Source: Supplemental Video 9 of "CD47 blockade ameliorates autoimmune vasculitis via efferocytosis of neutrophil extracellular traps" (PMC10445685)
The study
The authors ask whether CD47, a surface "don't eat me" signal, affects how macrophages take up dying cells (efferocytosis), using human neutrophils and endothelial cells in culture, patient kidney tissue and a mouse model.

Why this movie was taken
It belongs to the endothelial set (Videos 7-10). HUEhT cells, a human umbilical vein endothelial line, are labelled with CMFDA (green); human monocyte-derived, M1-activated macrophages are labelled with PKH26 (red). In this set, HUEhT are either nonstimulated or made necrotic with 500 µM hydrogen peroxide for 4 h; necrotic cells may be pretreated for 30 min with isotype control antibody or anti-CD47 antibody. The file carries no condition label; from the order, this is probably necrotic HUEhT with control antibody, but that is unsure. Single panel, one field. Images were taken every 7 min from the start of coculture; the printed clock (h:mm:ss) runs from 0:00:00 to 1:03:00. No scale bar.

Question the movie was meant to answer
Do the red macrophages take up green endothelial cells during the first hour of coculture, and if so how many and when?

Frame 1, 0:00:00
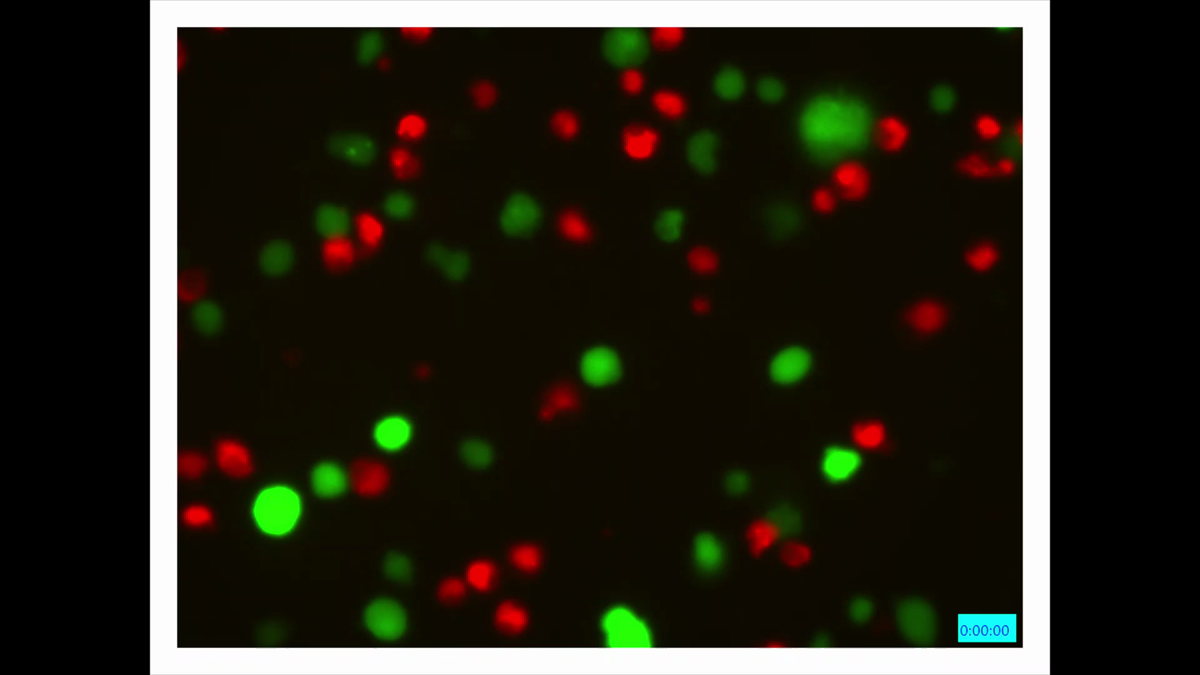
Efferocytosis is the clearance of dying cells by phagocytes, and here M1-activated human macrophages, their membranes carrying PKH26, have just met endothelial HUEhT cells filled with CMFDA. From other work, a macrophage touches its target, reads "eat me" cues such as exposed phosphatidylserine, then pushes actin-driven membrane around it and closes a phagosome. CD47 on the target opposes this: it engages SIRPα on the macrophage, which recruits phosphatases that restrain the cytoskeleton. The experiment asks how far that brake limits uptake of endothelial cells, probably peroxide-killed and control-antibody-treated here.

At time zero the two populations are intermixed but still separate. Most macrophages are compact and rounded, without obvious broad lamellae, as expected of cells that have only just settled. Several already abut endothelial cells, including one beside a brightly labelled HUEhT in the close-up, but no cup clearly wraps a target and no macrophage convincingly holds CMFDA; these contacts are probably chance. The HUEhT cells vary greatly in CMFDA, and some dim ones are lobed or indented. Dye leakage through damaged membranes could explain this, as could uneven loading or focal depth, so dimness alone does not prove necrosis. Engulfment should appear as CMFDA enclosed by, and moving with, a PKH26-labelled macrophage; overlap alone could be stacking.

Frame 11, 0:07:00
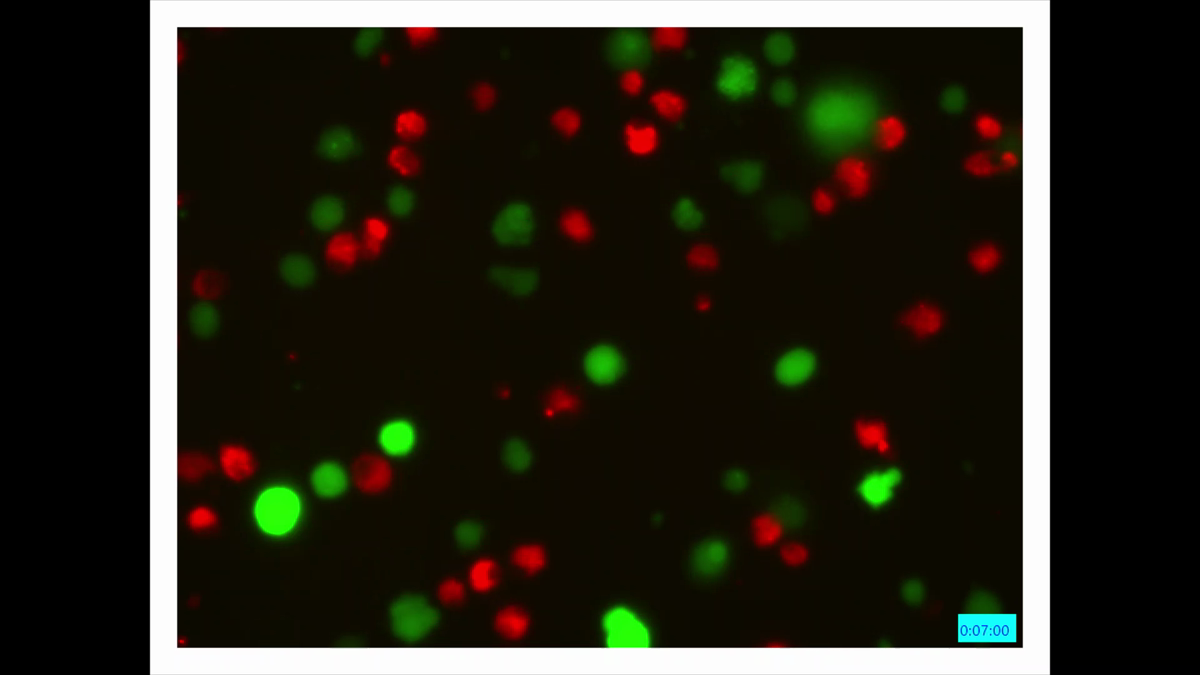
The macrophages have not visibly taken up an endothelial cell, and their apparent change of shape is only weak evidence that they are probing. Several that were smooth now look angular or notched, as expected if actin is reshaping their edges, but PKH26-bearing debris fixed to the dish sharpened at the same moment, so a shift in focus may simply reveal contours already present. The notches hold no CMFDA, so they are not evidence of phagocytic cups.

About half of the HUEhT cells have shifted by more than a quarter of a cell width, many in the same general direction, while nearly all macrophages stayed put. That fits loosely attached cells carried by fluid better than crawling, and poor adhesion would suit injured cells without proving necrosis.

The bright HUEhT beside a macrophage in the close-up has moved away and gained a rounded lobe, perhaps a membrane bleb or a second cell or fragment now seen beside it. The macrophage shows a small knob roughly facing it; a faint extension was already there at 0:00, so the knob may not be new. A gap separates the two. That early contact therefore did not mature into engulfment, supporting the view that it was chance.

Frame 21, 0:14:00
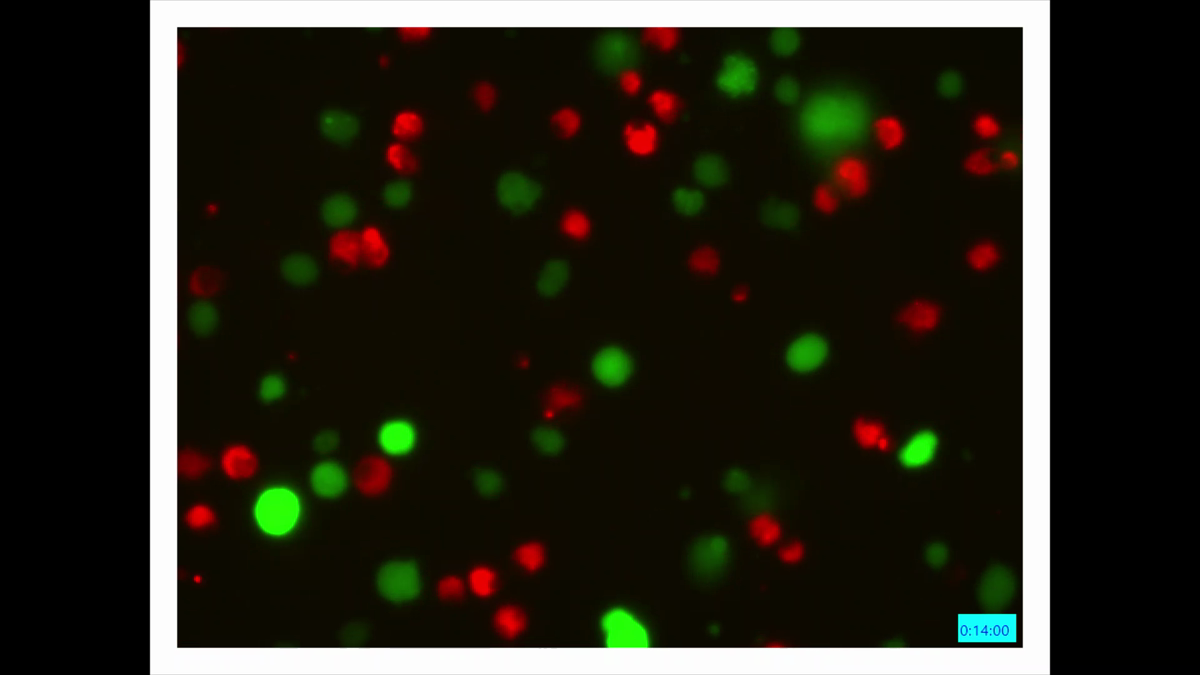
The macrophages are holding their positions without making visible headway toward uptake: none clearly encloses CMFDA. Most remain compact, with little overall change in outline at much the same focus as at 0:07, so there is no sign of general spreading. Two neighbouring macrophages now press more closely together, a contact between phagocytes.

More than half of the HUEhT cells keep shifting, and small PKH26-bearing bodies have moved too. Since fragments cannot crawl, this strengthens the case for passive drift, although directions vary locally. Drift shortens the time a macrophage has to tether a target. One small CMFDA-bearing fragment has stayed beside the same macrophage near the top since 0:07, close to its edge but outside it.

The bright HUEhT in the close-up, probably the same cell, is now farther from the macrophage and a smooth oval, while the macrophage keeps its knob. Its lobe may have been a tumbling view, a companion that separated, or a retracted bleb. Elsewhere, bright HUEhT cells remain beside a macrophage without being wrapped; another stays equally still with no macrophage touching it, so attachment to the dish could explain their persistence.

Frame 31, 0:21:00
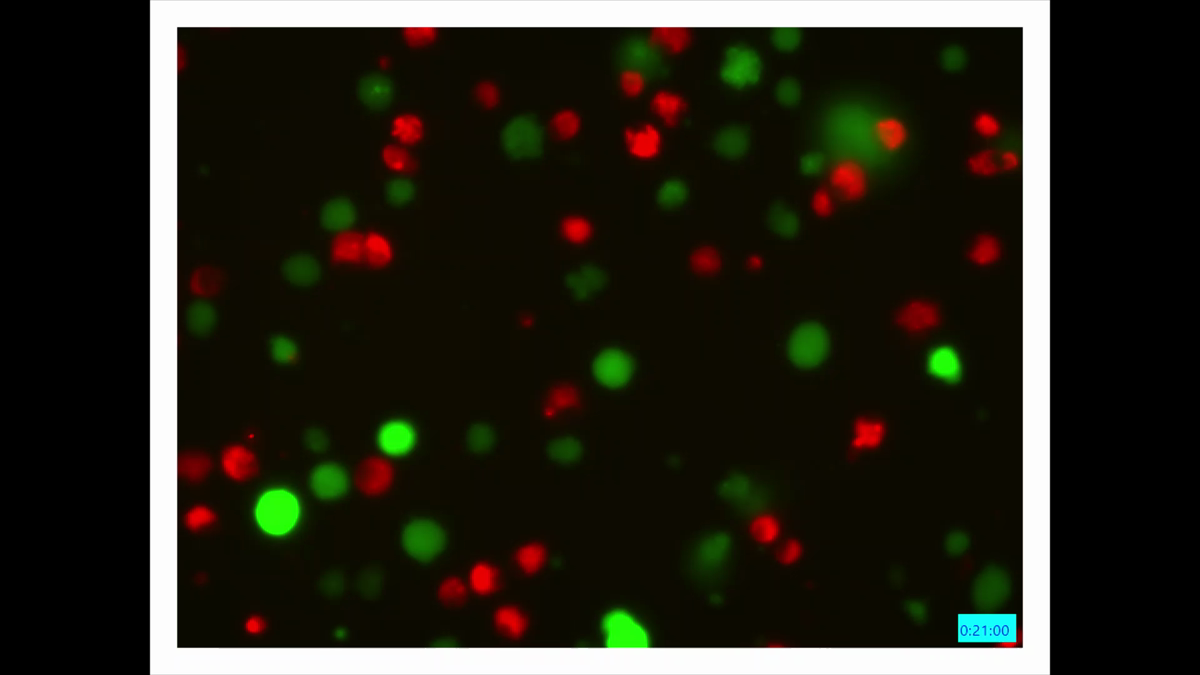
The macrophages still show no convincing uptake, though one is changing how its surface parts are arranged. The knobbed cell now looks four-lobed, and its bright knob has moved to the opposite flank, away from the HUEhT it once faced. A bright PKH26-bearing spot that shifts around the cell suggests rotation, a travelling ruffle or an attached fragment, rather than an arm aimed at a target.

That bright HUEhT, if the same cell, has drifted close to another macrophage, yet a gap remains. Many other HUEhT and small PKH26-bearing bodies moved in broadly the same direction while most macrophages stayed anchored, again favouring drift over crawling.

A large, blurred HUEhT now overlaps a macrophage that looked separate before. Its blur places it at another height, so stacking explains the mixed signal better than engulfment. Another HUEhT now overlies a PKH26 speck that sits exactly where it was at 0:07 and 0:14, so the cell has drifted across debris fixed to the dish and has acquired nothing.

Small CMFDA-bearing fragments are now more relevant targets: the one near the top remains close to its macrophage, and another has appeared beside a macrophage low in the field. Both lie outside the phagocytes.

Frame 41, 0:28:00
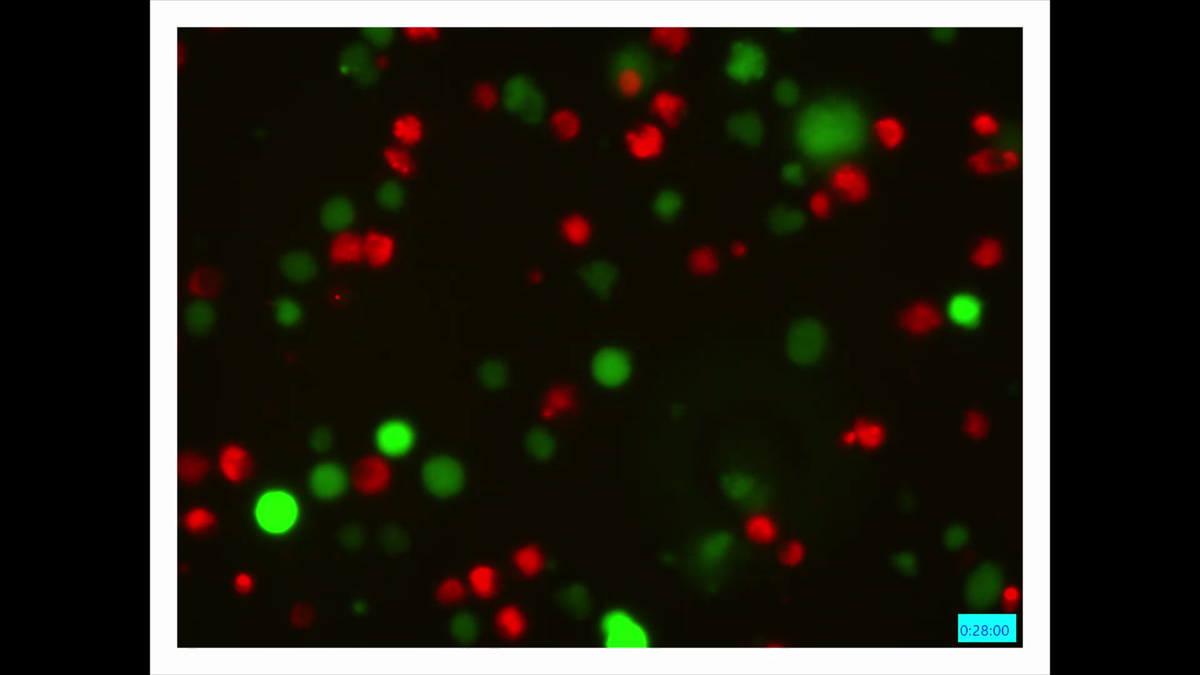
The macrophages still have not taken up an endothelial cell, but one HUEhT has probably just lost its membrane integrity. This cell, alone near the middle of the close-up, loses about 45% of its total CMFDA signal in 7 minutes, while neighbours that stay in place fade by about 7%. It hardly moves, and its outline stays sharp and only slightly smaller. Defocus should have blurred and enlarged it, so leakage of soluble dye through a ruptured membrane fits better. No macrophage touches it, so if this is lysis, it is probably independent of phagocytosis.

The large blurred HUEhT has slid off the macrophage it overlapped, leaving that macrophage free of CMFDA and confirming stacking. Near the top, another blurred HUEhT now surrounds a smaller macrophage's outline, again overlap rather than engulfment. The small CMFDA-bearing fragment beside a different macrophage there now touches its edge.

The bright HUEhT has drifted alongside its new neighbour, but a thin gap remains and no cup forms. The four-lobed macrophage is now rounder, with its knob standing out farther along the same side. Its continued movement around the cell favours an attached PKH26-bearing body or rotation over a fresh protrusion.

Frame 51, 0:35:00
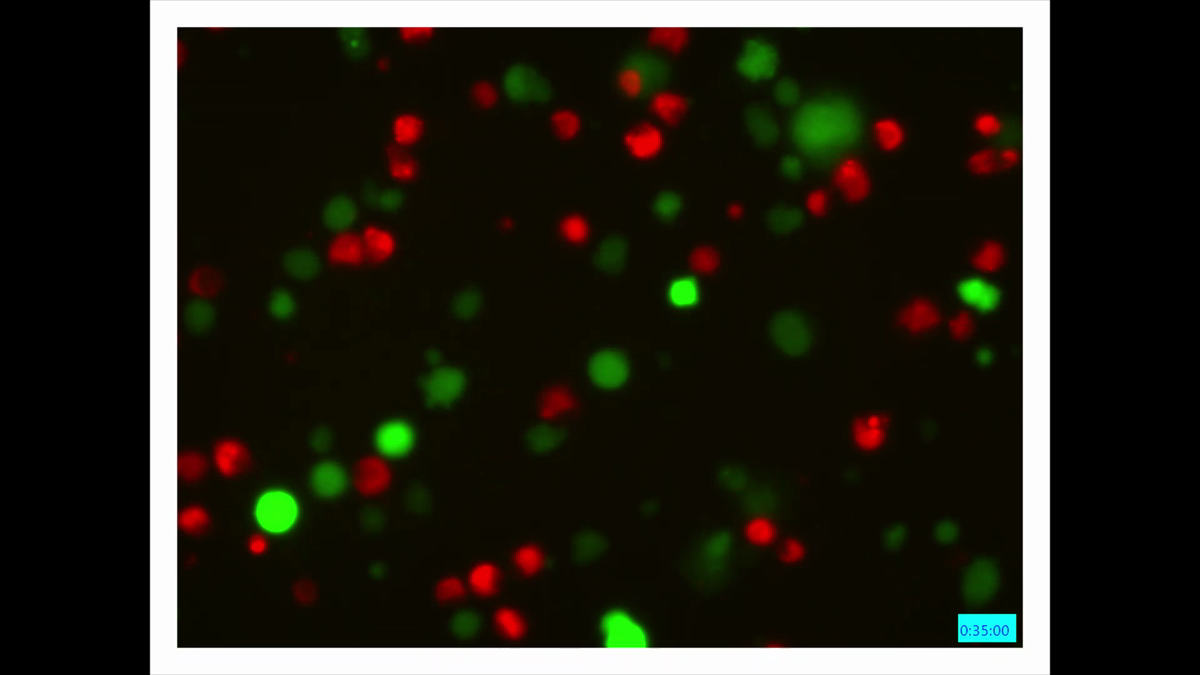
The macrophages still have not taken up an endothelial cell; some contacts break while others form. The macrophage near the top that lay within a blurred HUEhT outline is now at that outline's edge because the HUEhT shifted, which confirms overlap. Another HUEhT, near the clock, has lost the PKH26-bearing body that abutted it. Conversely, a small PKH26-bearing body has drifted up to the brightest HUEhT and now lies almost against it. It is much smaller than its partner and shows no wrapping.

A very bright HUEhT has appeared below a macrophage, so it was probably suspended and has settled into focus. The broad, faint halo seen at 0:28, four to five cell widths away and now gone, may have been this cell still floating. New potential targets may therefore still be arriving.

The bright HUEhT in the close-up is two-lobed again and farther from its neighbour. Recurrence of this shape favours a tumbling bilobed cell or pair over a retracted bleb. A smaller macrophage now lies below it, probably carried there as nearby cells drifted the same way, so not every macrophage is anchored.

The knobbed macrophage's bright body has moved round to a cup-like notch, again fitting rotation or an attached fragment, but it holds no CMFDA. The suspected lysed HUEhT remains dim, supporting lasting dye loss.

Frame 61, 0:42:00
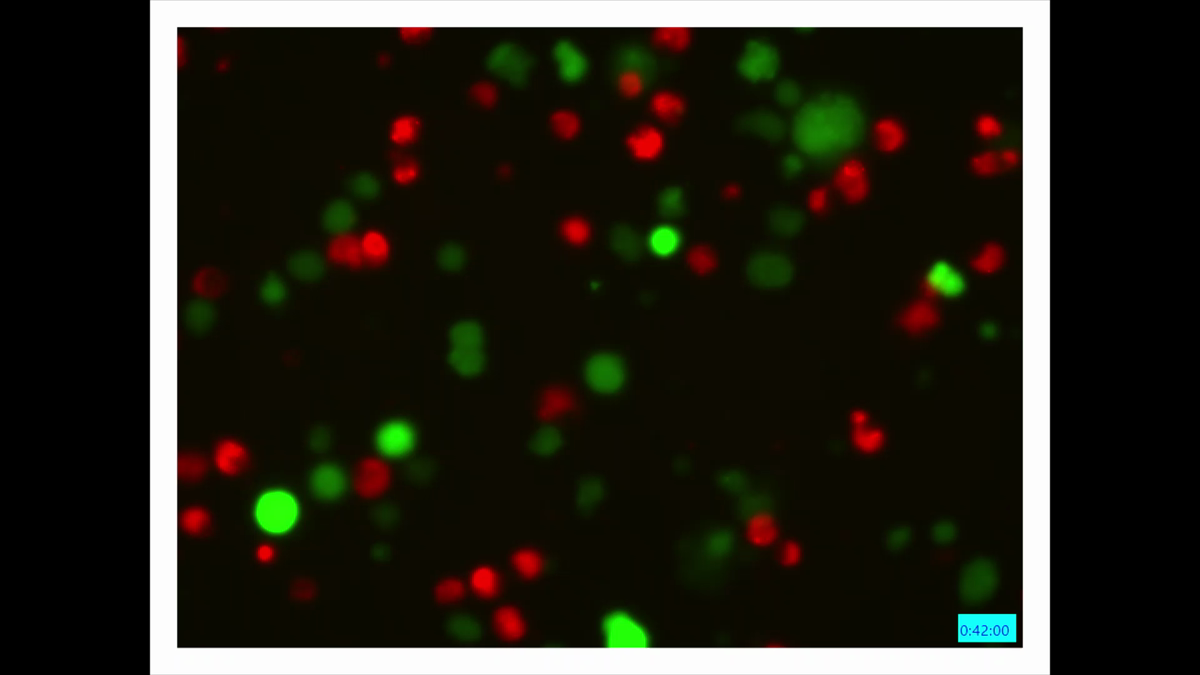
One macrophage may now hold an endothelial fragment, although no whole HUEhT has been taken up. The small CMFDA-bearing fragment that lay beside a macrophage near the top now appears just inside that cell's outline. Internalisation, attachment to its upper surface or simple overlap are all possible without depth information. From other work, large necrotic fibroblasts can be engulfed piece by piece (PMC6396166).

In the close-up, the bilobed bright HUEhT has moved toward the anchored macrophage on its lower left. A smaller PKH26-bearing cell, probably the one that lay below it, is now partly covered by its edge. Neighbouring HUEhT drifted in broadly the same direction, so this may be a collision or stacking. No membrane surrounds the CMFDA; lasting joint movement or progressive wrapping would support tethering.

Elsewhere, the recently settled, very bright HUEhT has slipped past its neighbouring macrophage and become round rather than squarish. Proximity again did not lead to capture. The suspected lysed HUEhT, which had held its place, has now drifted almost two cell widths, perhaps because it lost its attachment.

The PKH26-bearing body in the notched macrophage now sits outside the notch, still touching it. This weakens capture and favours a surface-bound fragment or protrusion.

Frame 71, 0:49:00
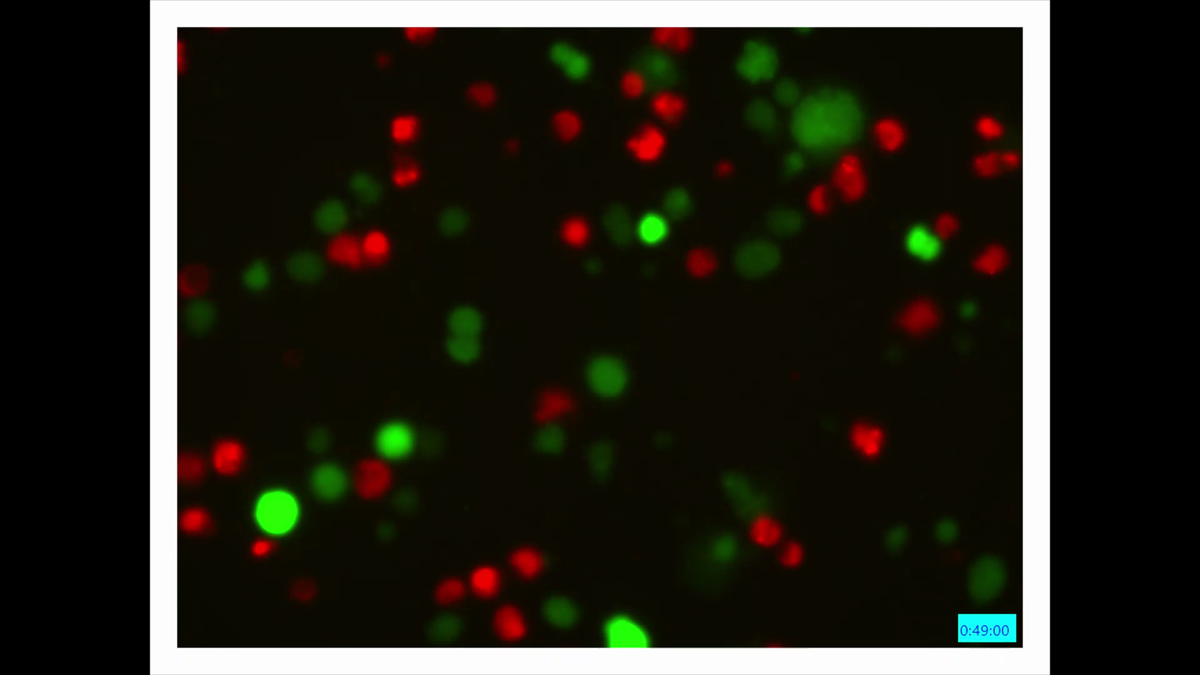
The macrophages show no whole-cell uptake, but the candidate fragment and the closest encounters persist. The CMFDA-bearing fragment near the top is again inside its macrophage's outline, now in a different part of it. Remaining with the macrophage through two images favours capture or surface binding over a passing overlap, without proving that it is enclosed.

The bright bilobed HUEhT has moved away from the anchored macrophage, and a small, round PKH26-bearing cell, probably the one it partly covered, now touches its opposite side. The two may be tethered and tumbling together in the drift, or the HUEhT may simply have slid across it. The small cell is clearly outlined, with no visible CMFDA inside and no cup around the HUEhT. The small PKH26-bearing body also still lies against the brightest HUEhT.

The blurred HUEhT near the top has slid aside from the small macrophage it overlapped, again confirming stacking. On the multilobed macrophage, the bright PKH26-bearing body now seems to lie over or against the cell, so rotation explains its disappearance as a separate knob as well as retraction or uptake does. Another macrophage has become crescent-shaped, but its hollow faces a neighbouring macrophage and holds no CMFDA, so it probably reflects ruffling or rotation.

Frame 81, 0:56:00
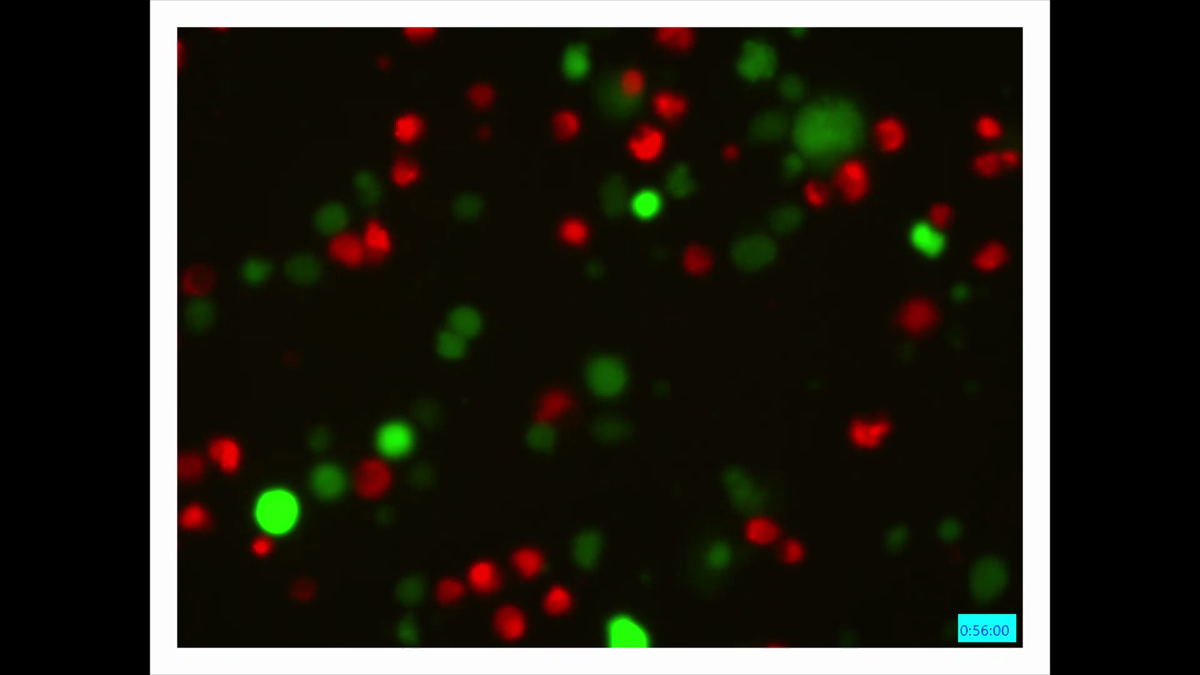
The macrophages still show no whole-cell uptake, but several close associations have lasted. The CMFDA-bearing fragment near the top appears inside its macrophage's outline for a third image in a row, the best candidate for fragment capture so far, though it could still be bound on the surface. Another fragment, low in the field, has stayed beside one macrophage since 0:21 and now presses against its edge.

The small PKH26-bearing cell has shifted around the bright bilobed HUEhT and now sits against the cleft between its lobes. It keeps a rounded outline, with no membrane arms around the HUEhT. Both have moved little since 0:49, and drift is now weaker across the field, so staying together is only modest evidence for tethering. The small PKH26-bearing body likewise remains against the brightest HUEhT.

Near the bottom, a PKH26-labelled cell now lies almost where a dim HUEhT was. It contains no visible CMFDA, and a similar HUEhT has appeared above it, so displacement fits better than engulfment. The blurred HUEhT near the top overlaps its macrophage again, showing that stacking can recur.

The multilobed macrophage is now wider, with a deep, empty notch between two arms, which favours continued ruffling or rotation rather than stable uptake of the earlier PKH26-bearing body.

